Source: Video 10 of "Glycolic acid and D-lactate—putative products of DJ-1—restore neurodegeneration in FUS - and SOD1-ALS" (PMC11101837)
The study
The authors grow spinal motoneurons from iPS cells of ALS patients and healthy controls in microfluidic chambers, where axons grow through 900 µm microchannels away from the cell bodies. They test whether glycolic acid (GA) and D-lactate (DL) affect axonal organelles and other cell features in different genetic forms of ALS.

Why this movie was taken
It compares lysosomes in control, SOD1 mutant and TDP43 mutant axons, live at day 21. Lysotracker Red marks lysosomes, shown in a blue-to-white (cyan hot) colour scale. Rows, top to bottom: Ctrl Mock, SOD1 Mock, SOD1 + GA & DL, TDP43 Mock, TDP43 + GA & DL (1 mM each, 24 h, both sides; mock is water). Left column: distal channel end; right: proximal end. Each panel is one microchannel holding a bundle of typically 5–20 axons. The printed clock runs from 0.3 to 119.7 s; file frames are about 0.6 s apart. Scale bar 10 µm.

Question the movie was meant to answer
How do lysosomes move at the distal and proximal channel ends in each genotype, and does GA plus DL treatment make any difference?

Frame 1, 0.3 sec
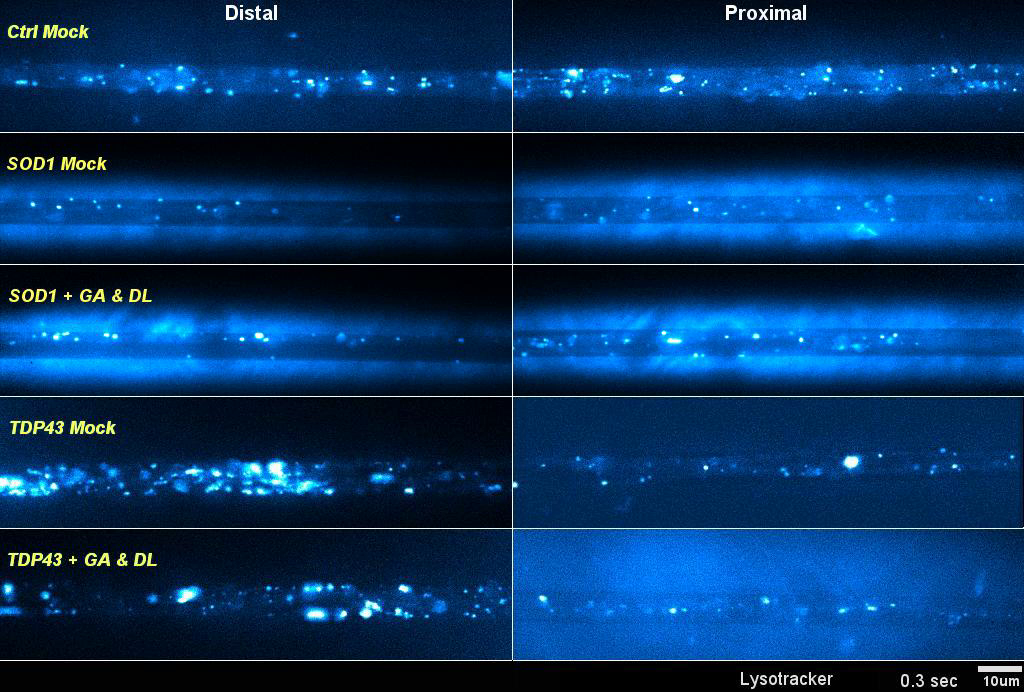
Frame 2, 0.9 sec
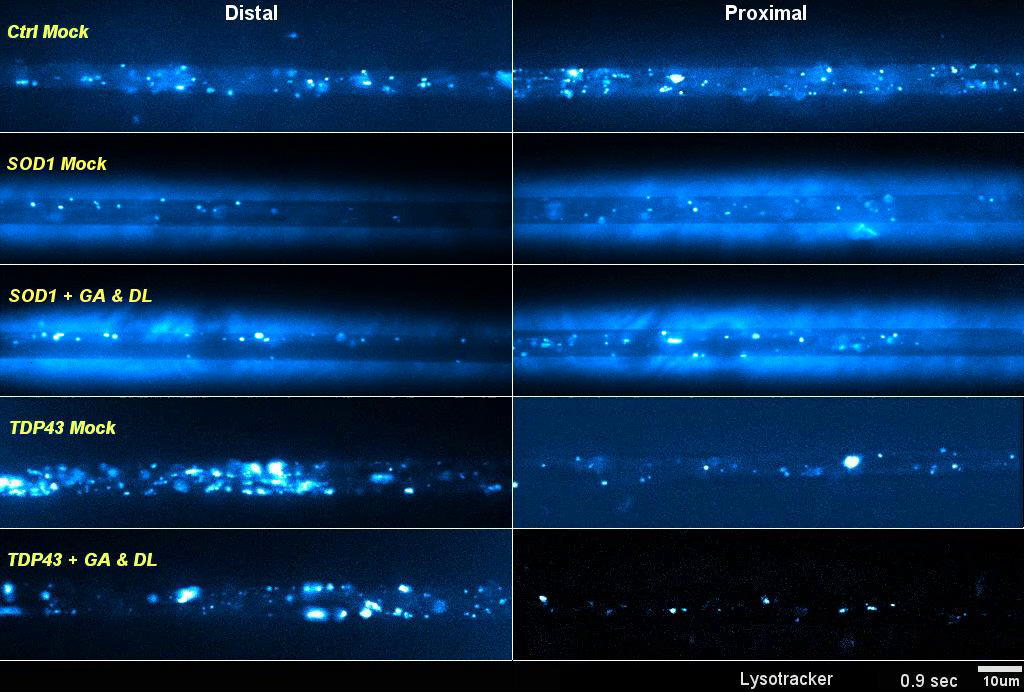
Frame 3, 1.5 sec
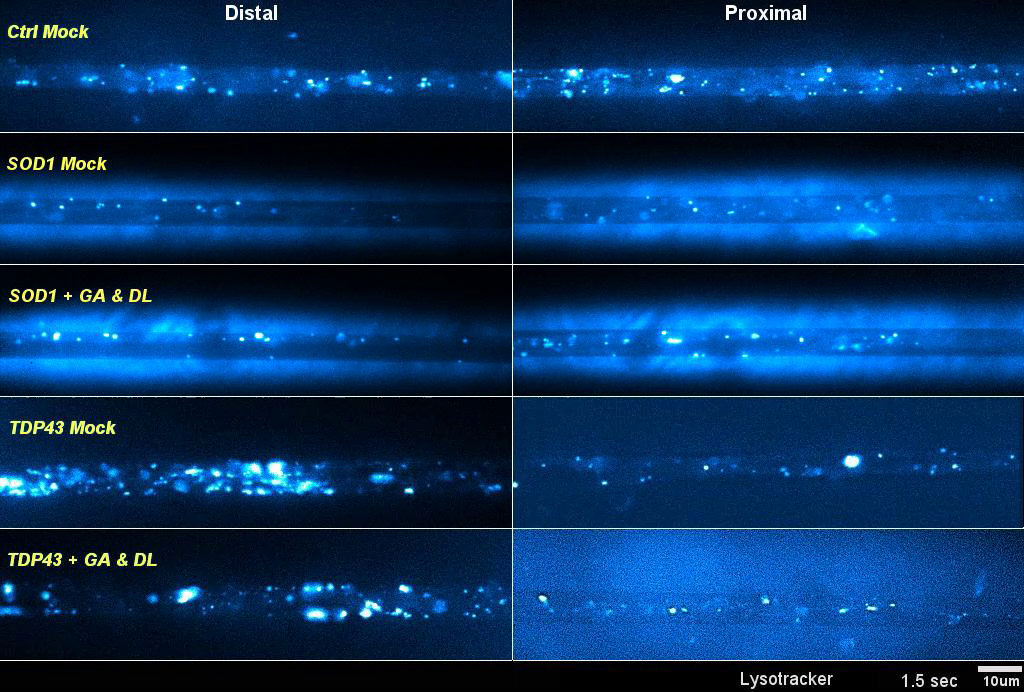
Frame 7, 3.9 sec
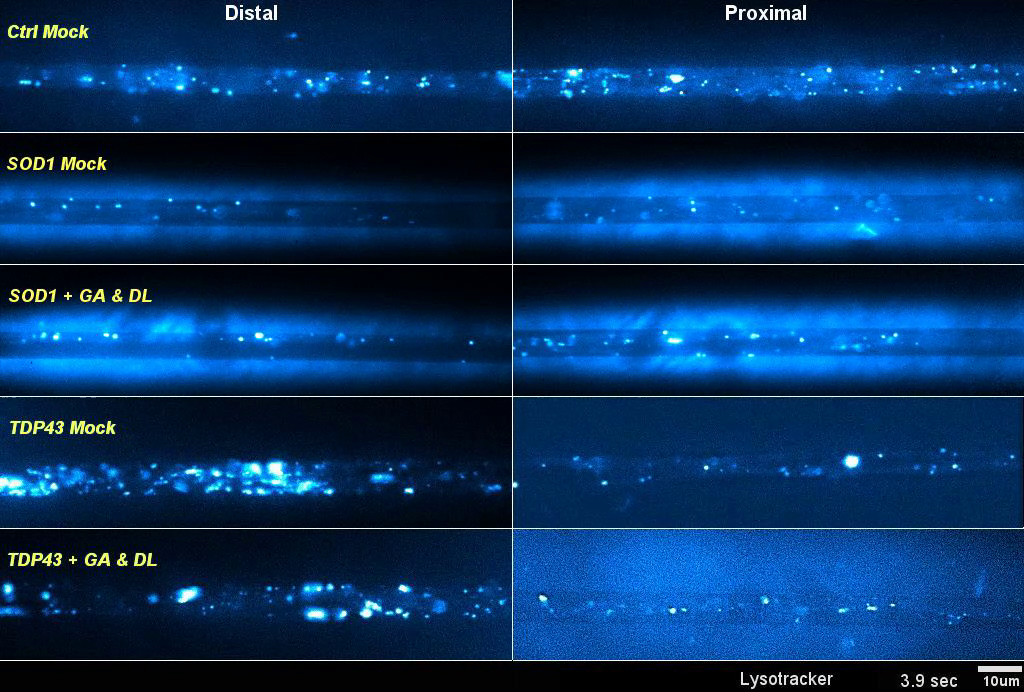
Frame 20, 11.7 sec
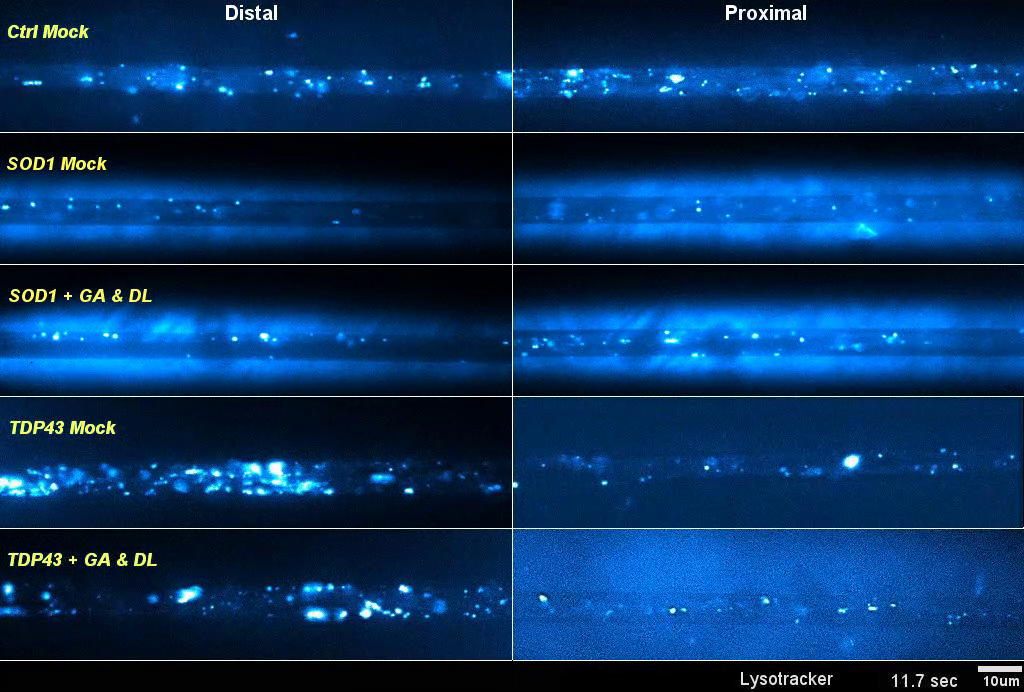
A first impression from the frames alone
TDP43 axons hold nearly all acidic organelles still for two minutes, small puncta and proximal end included. Seen: the large distal bodies and most small puncta keep the same arrangement from first to last frame, with or without GA plus DL. In the same time control and SOD1 axons carry runs of tens of micrometres. The earlier tracking estimate was below 1% moving at both TDP43 ends, against about 10-15% distally and 3-7% proximally in control and SOD1. Small puncta are held too and the proximal end is also quiet, so neither organelle size nor a purely distal defect explains it well. Inference: lost tracks, low ATP, disengaged motors or adaptors, or axons already degenerating but still holding acidic organelles. The signal persists, so proton pumping or at least trapped dye remains while transport fails. One channel per condition limits any genotype claim.

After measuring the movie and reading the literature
TDP43 axons barely move lysosomes: already reported
In four of four filmed channels of nerve fibres carrying a TDP43 mutation, acidic organelles spent only 0.1-2% of the time travelling, which is real but is what the source paper already shows, and a few organelles still travel far enough to show that transport has not stopped completely.

Limits first. Each condition is one channel, no isogenic TDP43 control is listed, and nothing here measures ATP, microtubules, motors or axon viability. Cause and mechanism are therefore untested.

What is seen: lysosomes in healthy axons travel along microtubules, and in this movie they spend 5-28% of tracked time in runs in the six control and SOD1 panels. In four of four TDP43 panels the share is 0.1-2.0%. Kymographs show mostly vertical lines there and many slanted ones elsewhere. Small spots are held as well as large ones. Mitochondria in the paper's other TDP43 movie are also quiet, 0-0.5% in four of four panels against about 10% or more elsewhere. Drift, repeated frames and the few blanked frames do not explain it. Planted movers of medium and high brightness were recovered 8-10 of 10 in every TDP43 panel; dim ones only 4 of 10 in Mock distal and none in treated proximal.

What went against a full arrest: retracking without the static scene found five tracks over 10 µm in treated distal TDP43 axons, some possibly pieces of one 43 µm journey. Mock proximal TDP43 matches control proximal in the share of tracks over 1.2 µm (34 against 32%) and in movement of large spots; it differs in long runs, 0 against 16. So "nearly all held" stands, "all" does not, and the proximal claim is weaker than the distal one.

What it means: two of eight TDP43 panels (lysosomes and mitochondria together) contain runs over 10 µm, so at least some axons have working tracks and motors. With the paper's normal JC-1 ratio this speaks against general axon death or loss of mitochondrial potential, but it does not exclude dead axons in some bundles or a local ATP shortage. Poor coupling of cargo to motors is an inference.

None of this is new in kind. The source states and plots reduced lysosome and mitochondrion motility at both ends in two TDP43 lines with no rescue, and Fig 5A shows these channels. Figs 1 and 3 give the FUS and inhibitor comparisons. Pal 2018 reported distal arrest with residual motility on the same platform; an independent group found fewer moving mitochondria, corrected in isogenic lines.

What is left is minor: the moving-time share, the size split, and the chance that the plots leave out most arrested organelles, because the cited pipeline drops tracks under 1.2 µm. I withdraw the suggestion that TDP43 is as arrested as FUS: distal FUS Mock has fewer run-frames (39) than either distal TDP43 panel (113, 490).

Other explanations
Probabilities are for the main cause and are judgement.
1) Dead or degenerating axons holding dye (about 7%): no viability dye, large bright distal bodies; against, normal JC-1 and long runs in one lysosome panel and one mitochondria panel. Only 2 of 8 TDP43 panels show a run >10 µm, so death of some axons is not excluded.
2) Energy failure (about 10%, can be the mechanism of the best explanation): distal CCCP and oligomycin A quieten control lysosomes (Fig 3A); against, normal JC-1 ratio. ATP was not measured.
3) Large organelles jamming the axon (about 5%): small puncta are held in 4 of 4 panels.
4) Dim movers missed (under 5%): dim planted spots found 4/10 in Mock distal and 0/10 in treated proximal, so hidden faint traffic is possible there; the other two panels recover 10/10.
5) Unrepresentative channels (about 5%): pooled plots agree in direction.

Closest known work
Nearest: the source PMC11101837 (opened), same channels and conclusion.
PMC6233479, Pal 2018 (opened): same platform; its figure legend says "virtual organelle arrest" in distal TDP43 axons, its text says residual motility and a milder state than FUS, proximal nearly unaltered. My retracking fits the residual motility: run-frames 113 and 490 in distal TDP43 Mock and treated, 39 in distal FUS Mock. The quiet proximal end differs from Pal 2018 but not from the source.
PMC8013789 (passages opened): fewer moving mitochondria in TARDBP iPSC motor neurons, normal after isogenic correction, restored by HDAC6 inhibition; no lysosome data found with my keywords.
Kreiter 2018: not found, not opened; cited by the source for the distal plus proximal defect.
PMC7090381: search listing only.
Left as new: only the moving-time share and the size split, as details.

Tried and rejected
TDP43 as still as distal FUS: suggested by run share (0.1-1.1% against 2.3%), not borne out after static removal. Jitter as a sign of frozen axons: TDP43 0.26-0.41 px overlaps Ctrl proximal 0.31. Frame correlation separates panels poorly. First planted test crashed after one panel; completed for the other three TDP43 panels and two moving panels in a check.

